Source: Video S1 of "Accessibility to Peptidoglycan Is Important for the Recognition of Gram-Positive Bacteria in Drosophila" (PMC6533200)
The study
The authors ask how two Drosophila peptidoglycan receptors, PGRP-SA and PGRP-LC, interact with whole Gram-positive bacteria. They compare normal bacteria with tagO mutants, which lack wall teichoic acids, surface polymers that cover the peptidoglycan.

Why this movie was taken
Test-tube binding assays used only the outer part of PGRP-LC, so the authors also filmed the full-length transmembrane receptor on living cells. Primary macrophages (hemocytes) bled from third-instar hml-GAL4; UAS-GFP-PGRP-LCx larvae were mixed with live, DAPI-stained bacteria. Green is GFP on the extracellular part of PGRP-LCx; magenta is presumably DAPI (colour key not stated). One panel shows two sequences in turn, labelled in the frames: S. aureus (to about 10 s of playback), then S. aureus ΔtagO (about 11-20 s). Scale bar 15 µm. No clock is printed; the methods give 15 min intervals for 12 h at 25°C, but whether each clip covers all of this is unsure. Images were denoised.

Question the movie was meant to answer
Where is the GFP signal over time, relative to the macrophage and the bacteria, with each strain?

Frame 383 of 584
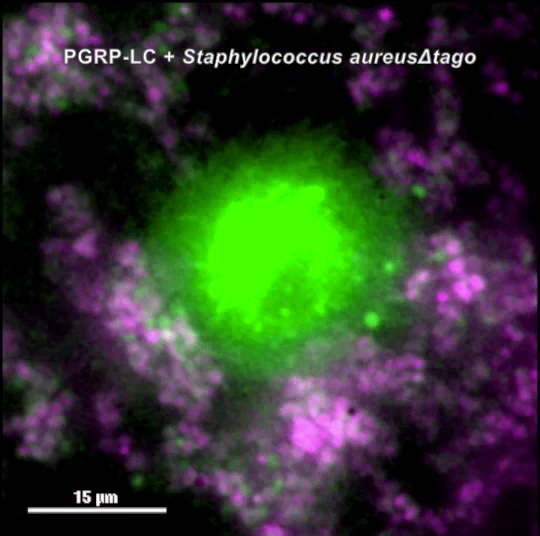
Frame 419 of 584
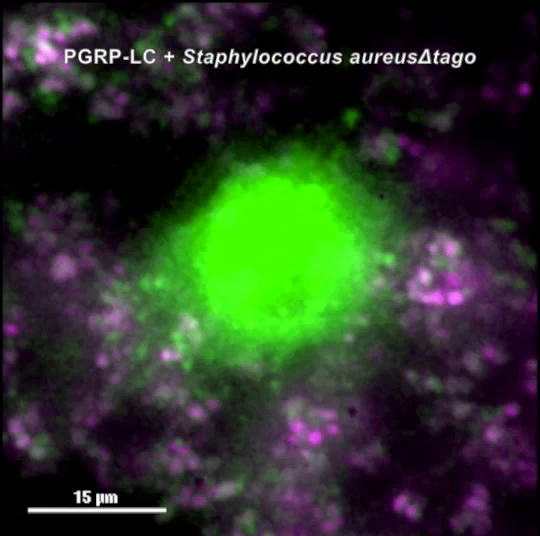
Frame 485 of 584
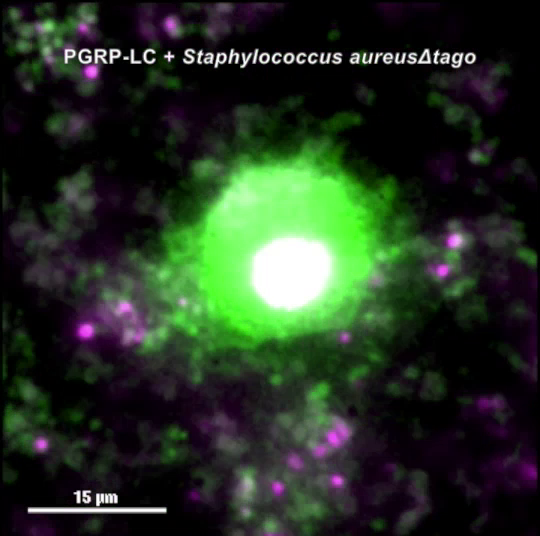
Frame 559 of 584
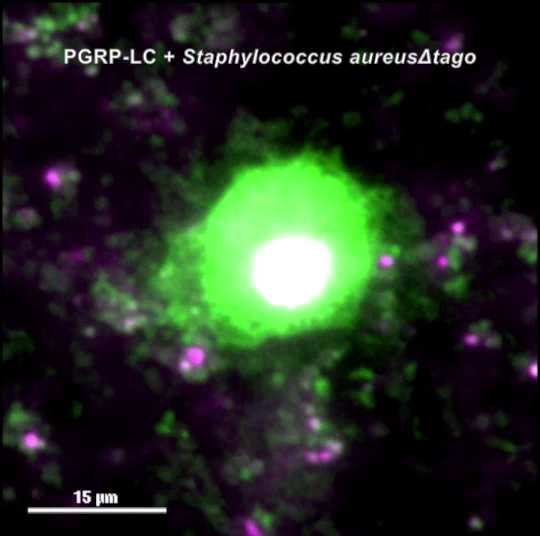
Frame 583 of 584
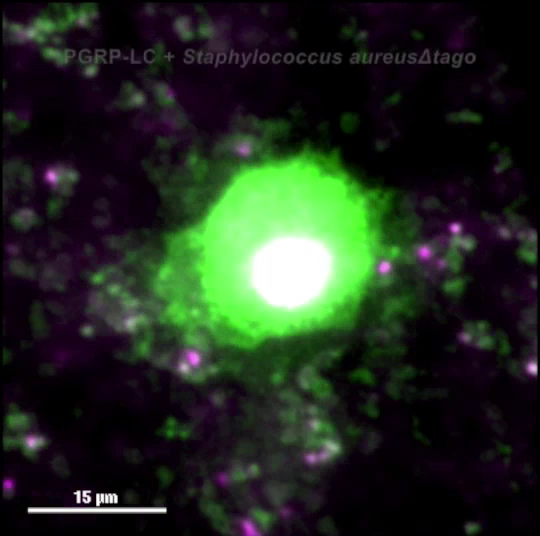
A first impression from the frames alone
A lone GFP-positive, DAPI-poor spot becomes a small cluster at a fixed place after the macrophage's death. Seen: a single faint GFP spot sits in a dark area at about frames 433-466. Several spots are there by 483-485, and a compact cluster of about 2-3 µm persists from about 516 to the end, with almost no DAPI. Inference: one-to-many at a fixed site over roughly two hours resembles a dividing microcolony whose dye has been diluted. If so, GFP-channel signal appears in new daughter cells, so it is either intrinsic autofluorescence or receptor still being captured from the medium. This could separate the two readings left open for GFP on distant bacteria. Settling receptor-bearing debris could look the same.

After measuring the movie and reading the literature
Green specks gather beside a fixed speck
In one place in one movie, a green speck that had sat still for hours beside a macrophage was joined within about half an hour by roughly two other green specks, one first seen several micrometres away, so the small group looks gathered rather than grown from one dividing bacterium.

This is one event: one cluster, in one field of one movie, and it cannot be repeated in the paper's other movie. What the particles are could not be tested, because the movie has no DIC and its steps are 15 min apart.

The first reader saw a lone green speck become a cluster and suspected a bacterium dividing after its dye had faded. The speck and the cluster are real. The speck is much older than described: it already sits in a DAPI-positive clump well before frame 433, and the clump then fades or leaves. It stays in nearly the same place, and remains a single peak in 22 of 22 steps from frame 457 on. Some of those late fits are blurred by neighbours.

At frame 475 another blob appears 4.5 µm away. Its nearest matches are closer at each of the next two steps. A further speck appears beside the fixed one at frame 487 with no visible path; it may have come from above. The resolved peaks go from one to two to three in 30 min and then stay at two or three for all 16 remaining steps. Green area rises 6- to 16-fold depending on threshold and circle, and only about 4-fold by a differently centred, padded measure. Cocci cannot divide so fast (established knowledge).

For about 4 h afterwards the area does not grow in 12 of 12 settings. In simulations the same test finds growth in 20 of 20 runs when cells double every 1-3 h, but in 12 of 20 at 4 h and 2 of 20 at 6 h. Very slow growth after the gathering therefore remains possible, but it would not explain the gathering. Sudden rises of this size occur at 15 of 250 random places in the field, so this is not a special site. Five other green regions showed no growth; I did not show that they assembled in the same way.

The reading best supported is arrival: green particles settle or drift and lodge beside one already stuck. This meets the first reader's own condition for refutation. Because no daughter cell is shown to acquire green, the event cannot separate autofluorescence from captured receptor.

The paper already reports receptor GFP on bacteria away from the cell with both strains, and Figure 3 shows clumped cocci with green around them. It does not mention this cluster. S. aureus clumping in insect plasma is known, though tagO mutants clump less there. Interest is low.

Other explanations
1. Dividing microcolony with diluted dye, about 4%. For: DAPI-poor, compact, similar-sized spots; doubling slower than about 3-4 h after f493 is not excluded. Against: 1 to 3 peaks in 30 min, one of them starting 4.5 µm away; the fixed spot does not split.

2. Focus or vertical entry, about 30% as part of the arrival (included in the 88%), about 4% as a pure focus change revealing cells already there. For: second newcomer untracked; haze varies. Against pure focus change: lone spot width 0.69-0.89 µm and amplitude 84-97 across f469-493.

3. Cocci already there, seen once the DAPI clump cleared, about 3%. For: a DAPI clump was there earlier. Against: the patch was nearly empty at f469-475.

4. Denoising or compression artefact, about 1%. For: visible blocks in blue. Against: 2-3 peaks persist for 17 steps.

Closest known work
Nearest opened: PMC6533200 (source): same system; receptor GFP leaves the cell and is found on distant bacteria. Left over as new: only that in one place about three such specks gather, which is ordinary.

PMC6542516 (passages opened): S. aureus aggregates in silkworm plasma and tagO knockouts aggregate much less. Same: clumping in insect material. Differs: bulk assay, no receptor; its tagO result goes against easy clumping here.

PMC8426923 (passages opened): time-lapse of true S. aureus microcolony growth, progeny per founder; a contrast case.

Not opened: Schmidt et al. 2011, cited in the source for PGRP-LCx detachment; PMC3868527 and PMC3197598, search listing only.

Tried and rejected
Division at doubling times up to about 3 h after f493: rejected, with a simulated positive control. Slower growth: not rejected.

Stage drift: rejected by a static dust speck where resolvable.

Other clusters: of 7 regions returned, one is the macrophage halo (239,221) and one is this cluster; of the other 5, 0 grew significantly (slopes -0.35 to 0.02 per h). This does not show them assembling, so I withdraw the earlier statement that other clusters assemble in the same way. They are seen to change shape and membership only by eye.

At the cluster found automatically (168,426; centre differs from mine), the largest padded 30 min ratio is 3.9, not 11: the size of the jump depends on the circle used and on padding.

mmc3 ΔtagO green texture: uninterpretable, other fusion and scaling. Wild-type counts: different threshold, not comparable. Nearest-neighbour step displacement: mixes motion with missed detections, not used.

